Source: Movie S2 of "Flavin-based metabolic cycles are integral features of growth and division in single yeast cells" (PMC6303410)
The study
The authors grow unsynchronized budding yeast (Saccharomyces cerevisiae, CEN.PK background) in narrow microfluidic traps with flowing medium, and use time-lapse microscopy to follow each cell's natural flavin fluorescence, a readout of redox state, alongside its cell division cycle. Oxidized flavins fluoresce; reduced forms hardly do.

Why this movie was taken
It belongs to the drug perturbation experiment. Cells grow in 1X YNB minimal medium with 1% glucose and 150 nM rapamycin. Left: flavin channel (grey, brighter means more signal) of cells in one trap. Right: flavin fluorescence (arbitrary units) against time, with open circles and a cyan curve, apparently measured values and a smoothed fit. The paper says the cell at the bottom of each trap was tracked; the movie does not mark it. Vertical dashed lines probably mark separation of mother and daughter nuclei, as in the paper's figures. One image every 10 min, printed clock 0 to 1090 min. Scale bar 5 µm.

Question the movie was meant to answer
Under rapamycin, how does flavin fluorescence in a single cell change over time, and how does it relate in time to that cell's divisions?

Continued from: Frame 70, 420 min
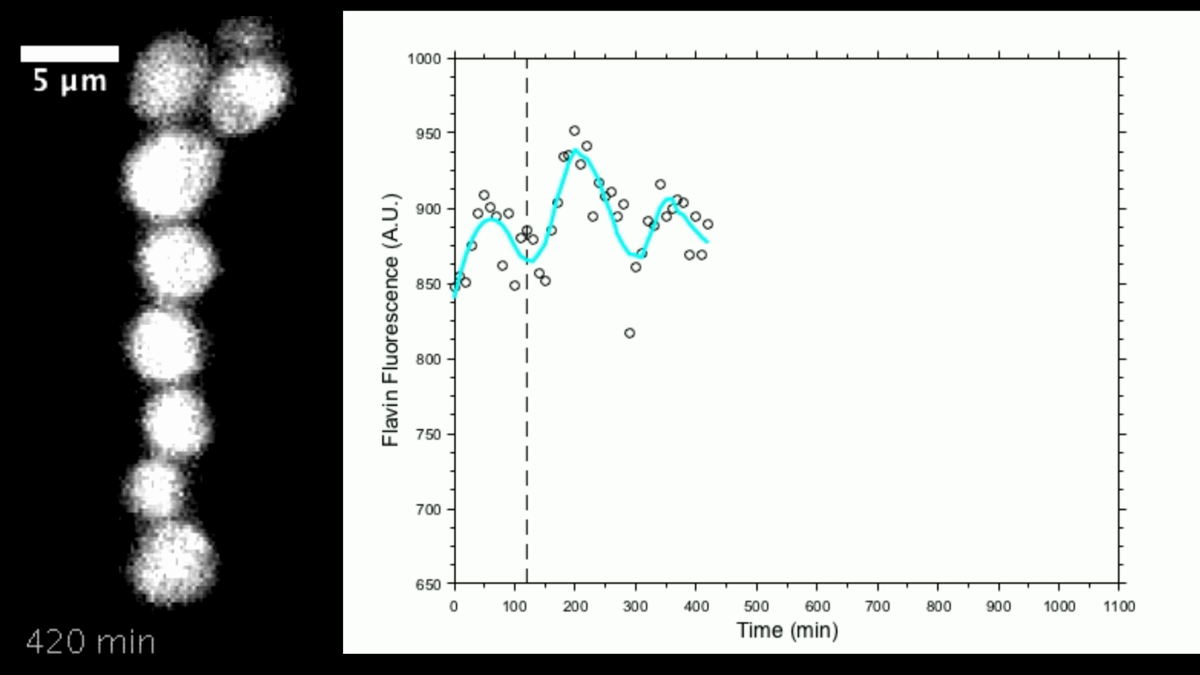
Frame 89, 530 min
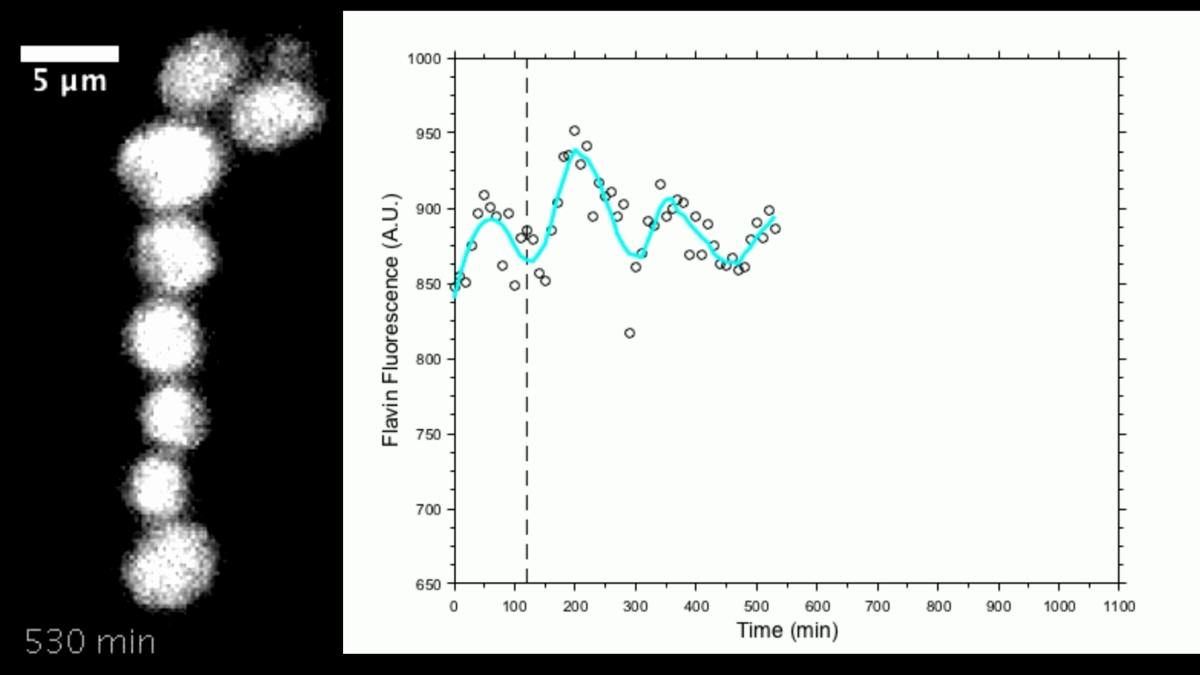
The tracked cell completes its third swing and begins a fourth, still without a second marked division 410 min after the first. Its flavins become more reduced, with readings falling from about 889 units to a tight 859-867 between 440 and 480 min, then shift toward oxidized as they climb to 880-899. NADH supply probably caught up with electron removal and then lagged again. The well-sampled trough makes the third cycle more secure than I judged, and scatter alone a poorer explanation.

Fitted troughs near 125, 305 and 460 min are 155-180 min apart, so the rhythm is roughly regular, and only the first trough coincides with nuclear separation. This supports a metabolic oscillator that can run while division is held back, probably in G1 by TORC1 inhibition.

The tracked cell shows no clear bud but begins to enlarge, its outline growing from about 12 to 13.5 µm² in both length and width, so growth is slowed rather than stopped. Its presumed daughter barely enlarges. The column advances only about half a micron. The broad cell near the mouth turns across the trap, and the pair beyond it shifts sideways, probably by contact or flow.

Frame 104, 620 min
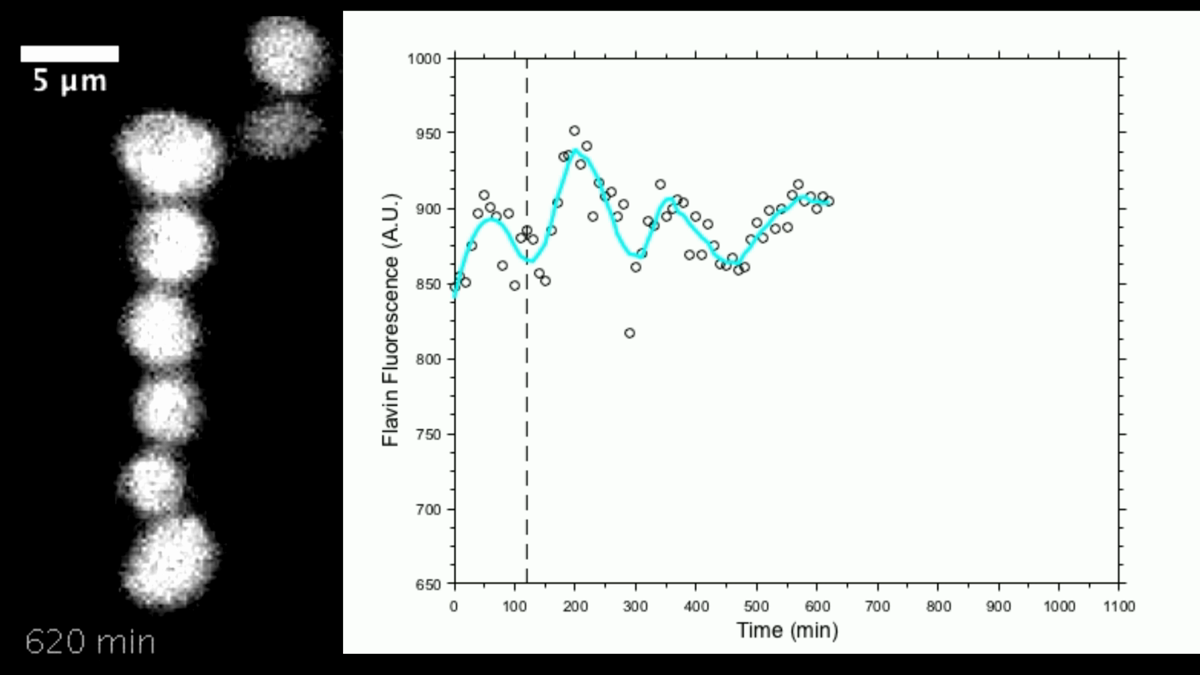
The tracked cell completes the rise of its fourth swing toward oxidized flavin and then holds there, still with no second division marked 500 min after the first. Its readings climb from about 887 units to 916 at 570 min, then stay within 900-908, while the fitted curve levels near 907. Electron removal from flavoproteins and resupply by NADH have probably come into balance, but no clear fall confirms a peak yet.

If the peak lies near 585 min, it follows the third by about 230 min, against 140 and 155 before. The rhythm may therefore be slowing under prolonged TORC1 inhibition, and my "roughly regular" now looks too firm.

The tracked cell keeps enlarging, to about 14.4 µm², a fifth more than at 340 min when its flavin reading was just as high. It is probably growing slowly through G1; it also tilts beside its presumed daughter and shows no distinct bud. The column advances about half a micron. Near the mouth, one cell dims steadily as its outline shrinks, so it is probably leaving focus rather than becoming reduced; its neighbour was displaced or washed away by 600 min.

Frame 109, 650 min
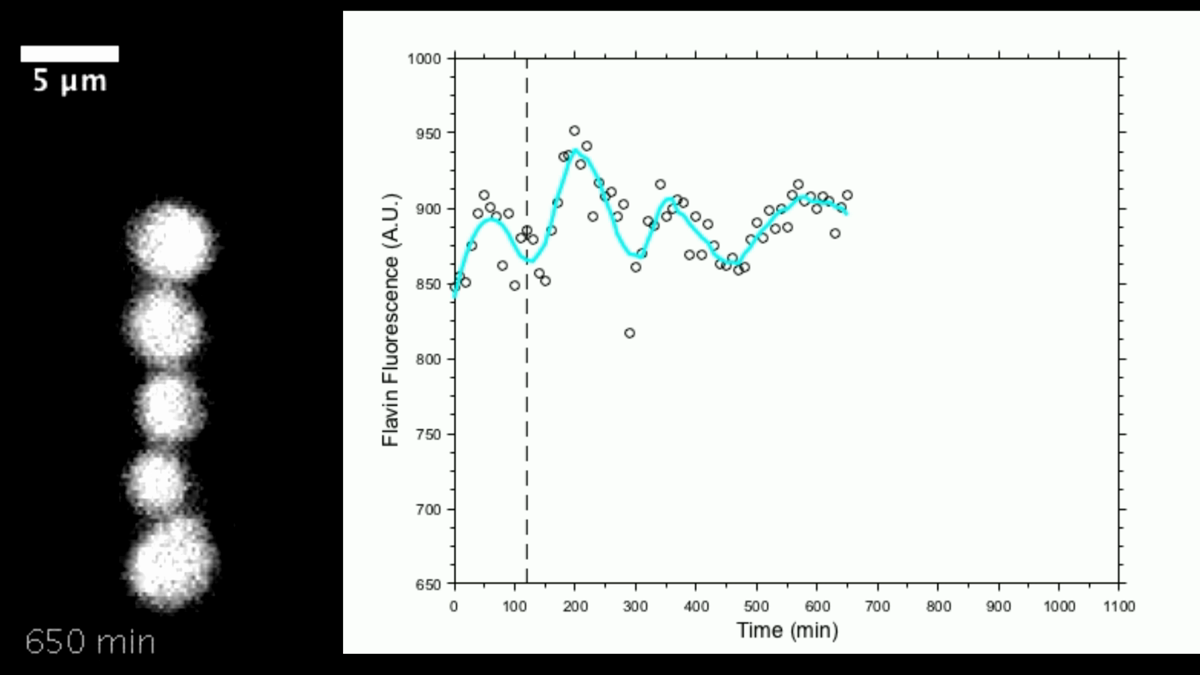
The tracked cell remains near the oxidized side of its fourth swing, with electron removal from flavoproteins and their resupply by NADH still close to balance. Its reading dips from about 905 units to 883 at 630 min but recovers to 900 and then 909, so the dip is probably scatter or tilt. The fitted curve eases from about 903 to 896, hinting at a turn toward reduction, but the readings do not yet show one; the fit probably anticipates later points. No second division is marked 530 min after the first.

The tracked cell looks rounder at 650 min, probably by turning, but it keeps its enlarged area of about 14 µm², so the growth of the past 200 min was real. No bud is clear. The remaining column hardly advances, consistent with growth slowed by TORC1 inhibition.

Between 640 and 650 min, the broad cell and the two beside it at the mouth disappear together, probably swept off by flow rather than lysed. The dim one had kept fading beforehand, which fits its drifting out of focus.

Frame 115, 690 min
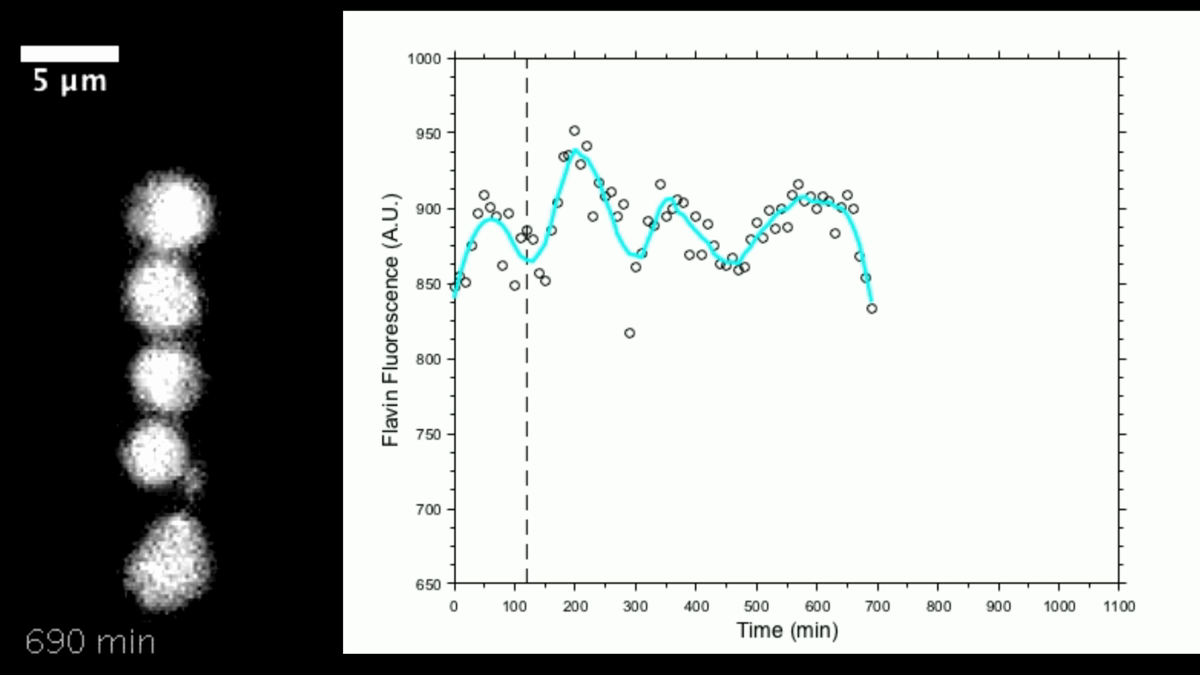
The tracked cell has left its oxidized plateau and is becoming reduced quickly, probably because NADH now supplies electrons to its flavoproteins faster than oxidases remove them. Its readings fall in every step, from about 909 units to 900, 868, 854 and 833, and the cell visibly dims while its neighbours stay bright, which argues against a lamp change. This confirms the fourth peak and is steeper than earlier fitted declines, although the cell also becomes tapered toward the column, so tilt could exaggerate the loss.

A small, faint body appears beside the presumed daughter by about 660 min, as the plateau ends, and is distinct by 690 min. A faint strand then joins it to the tip of the tracked cell's taper, as a bud neck would. It is therefore probably the tracked cell's second bud, emerging near an oxidized peak as the first one did. A gap opens there as the column advances about 1.5 µm, which fits a bud pushing from a mother that had already been enlarging, though flow could also shift the cells. No second division is marked 570 min after the first.

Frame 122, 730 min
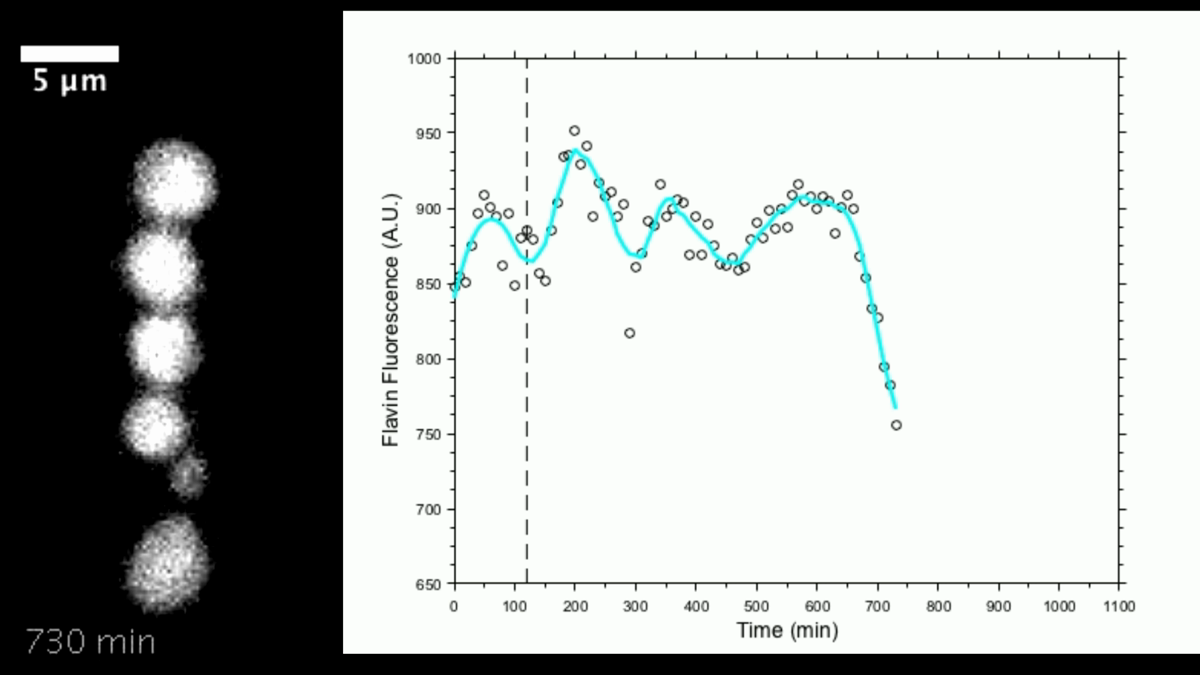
The tracked cell keeps moving toward reduced flavin and leaves the range of all its earlier swings, falling from about 833 units to 827, 795, 782 and 756. That is nearly 17% below 650 min, with no trough yet, while its neighbours stay bright. NADH is probably outpacing electron removal. In other work respiration is estimated to run high in budded cells (PMC9970877), so reduction here need not mean slower respiration; electron supply may simply rise more. Loss of flavoprotein or its delivery into a bud could contribute. Simple growth dilution is unlikely because the cell's outline shrinks slightly. It keeps dimming as its outline becomes smoother by 730 min, so tilt now explains less of the fall than I allowed.

The faint body enlarges and brightens steadily, supporting a growing bud. The presumed daughter and column advance about 1.5 µm, but the body's end facing the tracked cell barely moves, and a faint strand joins the two on several images. Both favour the tracked cell as parent. If so, the cell has re-entered the cycle despite rapamycin, and its flavins turn reduced while the bud grows, as they did in the first cycle. No second division is marked.

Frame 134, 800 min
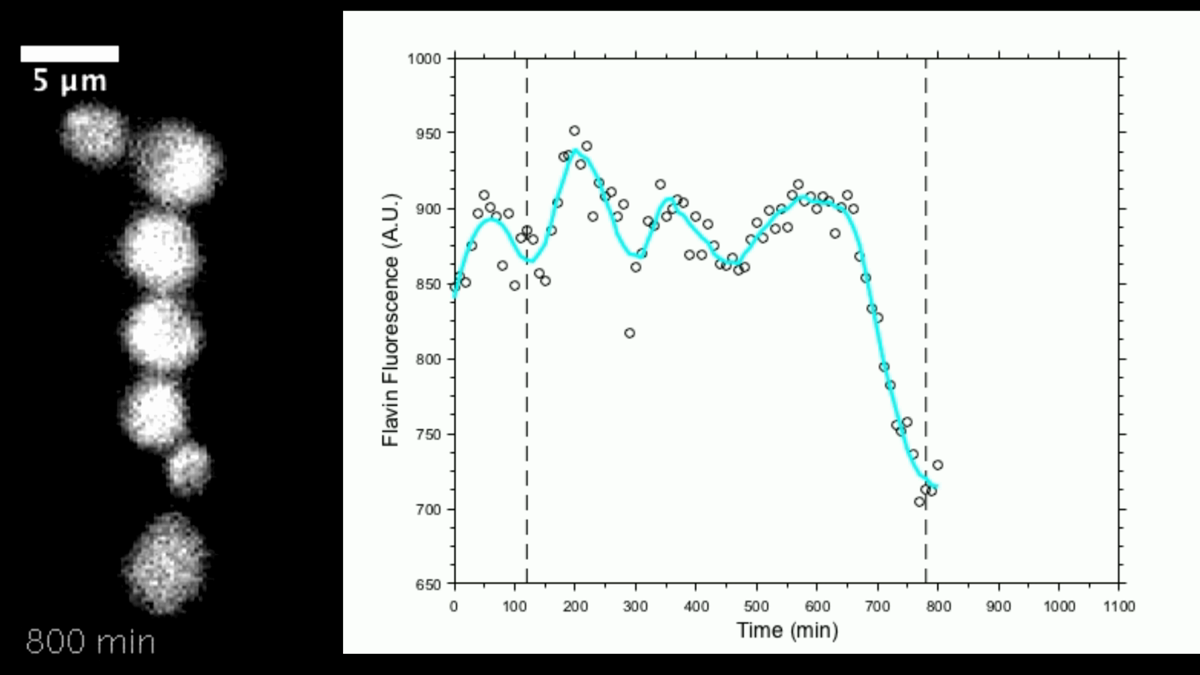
The tracked cell has probably separated its nuclei again: a second division is marked at 780 min, 660 min after the first, so the cycle ran very slowly under rapamycin but was not blocked. This favours the small body as its own bud, which keeps enlarging and brightening as the column advances under 1 µm; the faint strand joining it to the mother is last seen near 760 min. About 120 min passed from first sight of this bud to nuclear separation, against about 60 min in the first cycle. In other work rapamycin delays entry into mitosis as well as G1 (PMC2375053), so both delays may act here.

The plunge toward reduced flavin has ended. Readings pause near 755 units, drop to 705 at 770 min, then hold near 712 and reach 729, so electron supply by NADH and removal are probably rebalancing; one higher point does not establish re-oxidation. Transfer of flavoprotein or mitochondria to the brightening bud may contribute to the loss.

Both marked divisions now fall near fitted troughs, while those near 305 and 460 min had none. In two other cells of this study that divide repeatedly, most marked divisions also fall within about 30 min of a trough, after falls of up to about 170 units. Redox cycling can therefore run without division, yet division seems to favour the reduced phase.

The cell appearing at the mouth at 760 min, already large, was probably carried in by flow.

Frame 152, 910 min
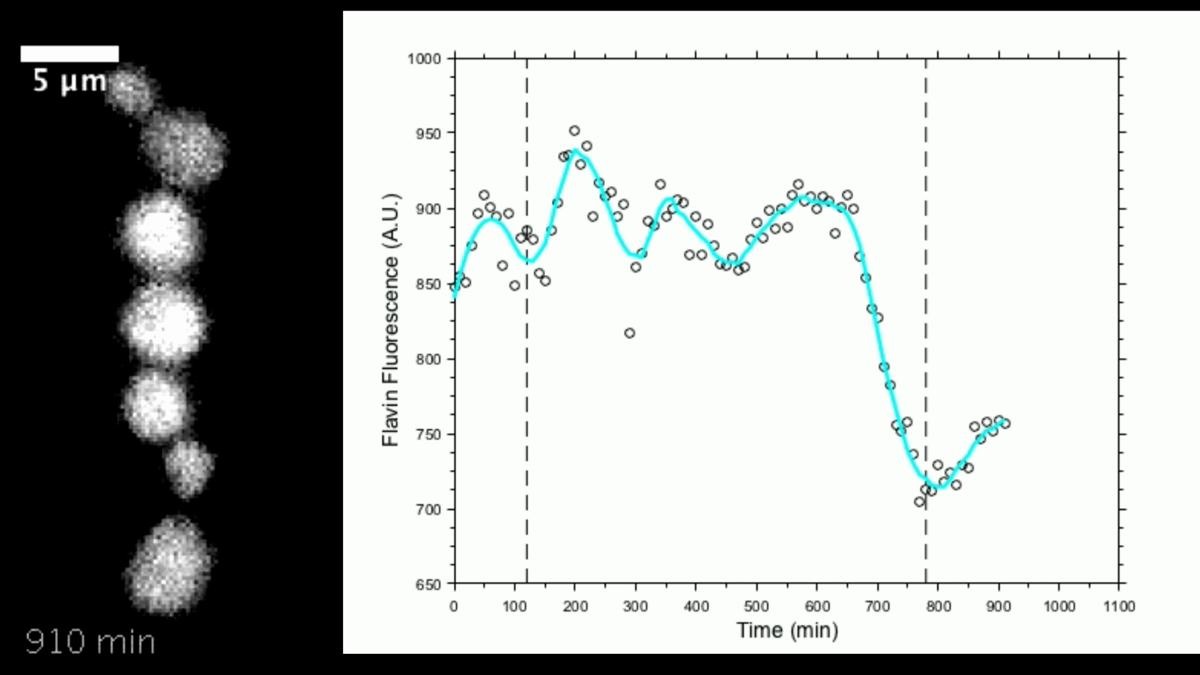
The tracked cell is slowly becoming oxidized again after its second nuclear separation, probably because oxidases now remove electrons from flavoproteins a little faster than NADH supplies them. Its readings scatter between 716 and 729 units until 850 min, step to 755 at 860 min, then hold at 747-759. That regains only about a quarter of the roughly 200 units lost. The rise resembles an ordinary swing on a lower baseline, so a smaller flavoprotein pool or a lasting change in metabolism may underlie the plunge alongside reduction.

Its presumed bud barely enlarges and stays dim, so growth may have paused around mitosis.

The broad cell near the mouth dims steadily while a small body, hinted at from 860 min, is exposed on its outer side at 870 min and enlarges, probably a bud. This resembles the tracked cell's dimming around budding, though tilt or focus could contribute; the cells below stay bright. The cell formerly beside it was probably washed away between 860 and 870 min.

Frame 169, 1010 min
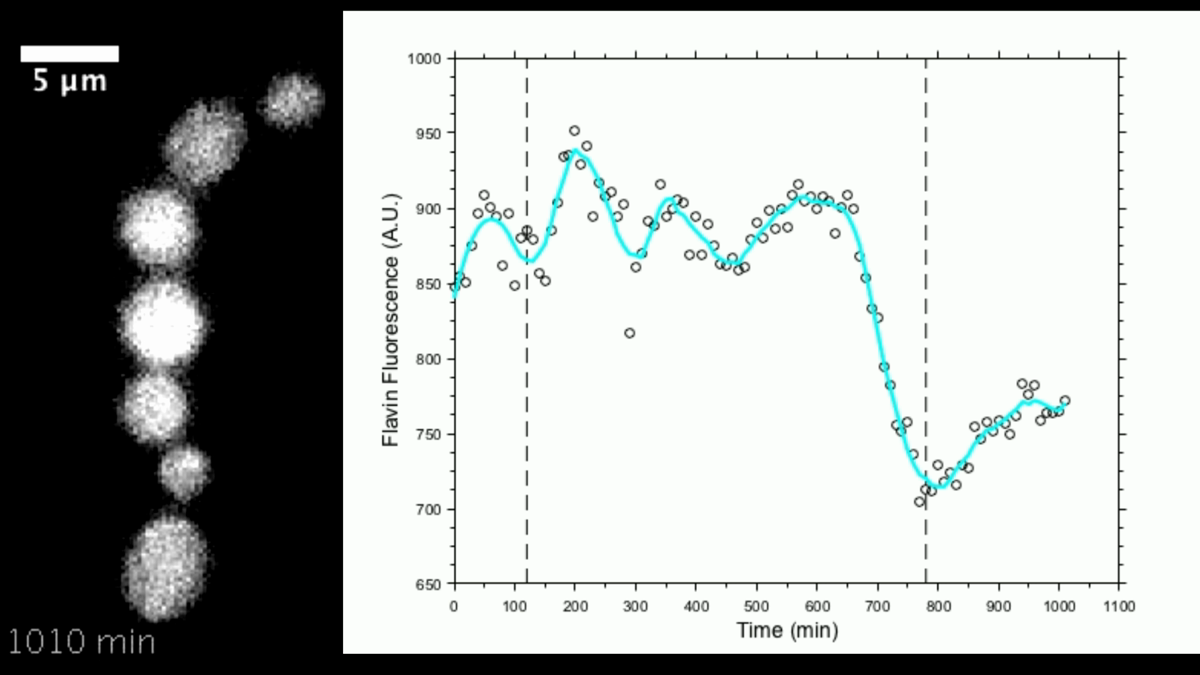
The tracked cell's partial shift back toward oxidized flavin has levelled off, so electron removal and resupply by NADH are probably near balance again. Its readings climb from about 750 units at 920 min to 777-784 at 940-960, then settle at 759-772. The fitted curve peaks faintly near 950 min, a drop too small to establish another cycle. This plateau lies about 100 units below the earlier troughs, which could mean a lasting change in flavoprotein content or metabolism. Yet another cell of this study, with no marked division, stayed below its own earlier troughs for about 200 min and then recovered, so a long reduced phase remains possible. No third division is marked 230 min after the second.

The mother itself enlarges again, from about 13 to 14.4 µm², so it keeps growing slowly. Its presumed bud becomes rounder and slightly brighter but hardly larger, consistent with a daughter after cytokinesis, though separation cannot be resolved. The column barely advances.

Near the mouth, the small body enlarges until about 970 min and is still in place at 980; by 990 min a dimmer one lies on the opposite side, across a dark gap. The pair probably swung in the flow, although replacement by another cell is possible. The broad cell brightens as it turns, which weakens my redox reading of its dimming.

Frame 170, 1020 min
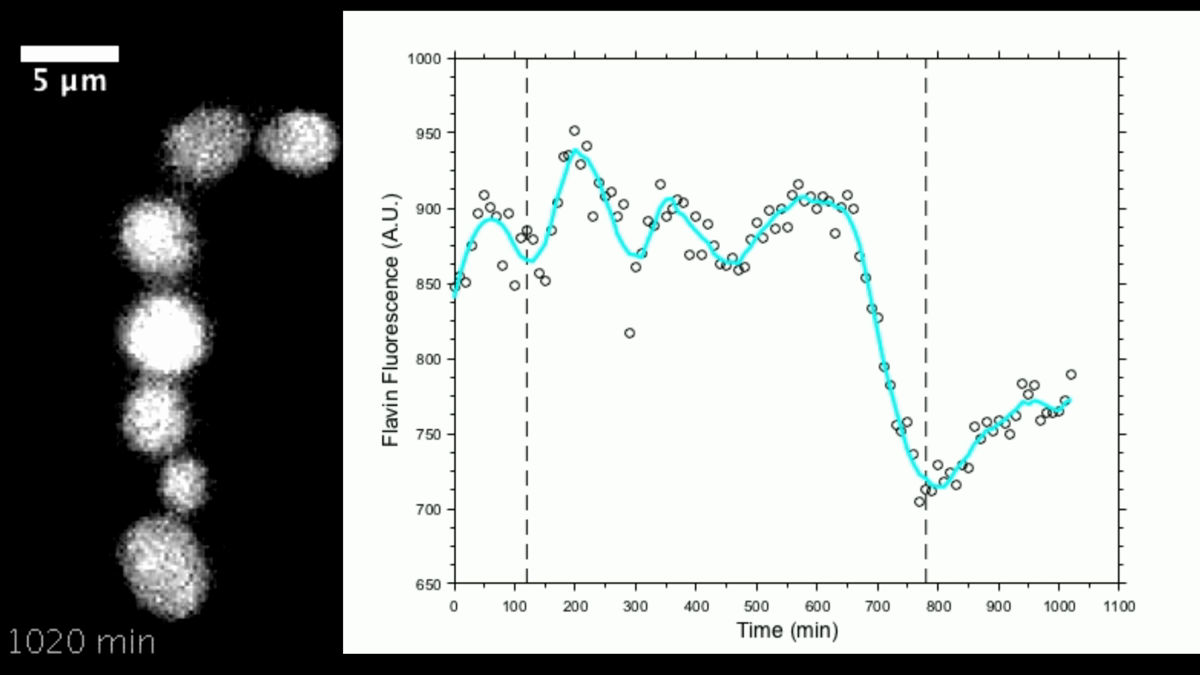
The tracked cell may be resuming its shift toward oxidized flavin after the plateau. Its reading rises from about 772 to 790 units, slightly above the 777-784 reached at 940-960 min and the highest since the plunge. If real, electron removal is again slightly outpacing resupply by NADH. However, the cell's long axis swings between the two images, so changed tilt could account for an 18-unit step, and the fitted curve lifts only to about 772. The cell still sits well below its earlier troughs, and no third division is marked 240 min after the second.

Its presumed daughter and the cells above settle about half a micron back toward it. This is probably relaxation or flow, since growth would push them outward.

Near the mouth, the body beside the broad cell looks larger and brighter, too fast for growth in 10 min under rapamycin. It probably turned into focus or was replaced, so its earlier apparent size is a poor guide to bud growth.

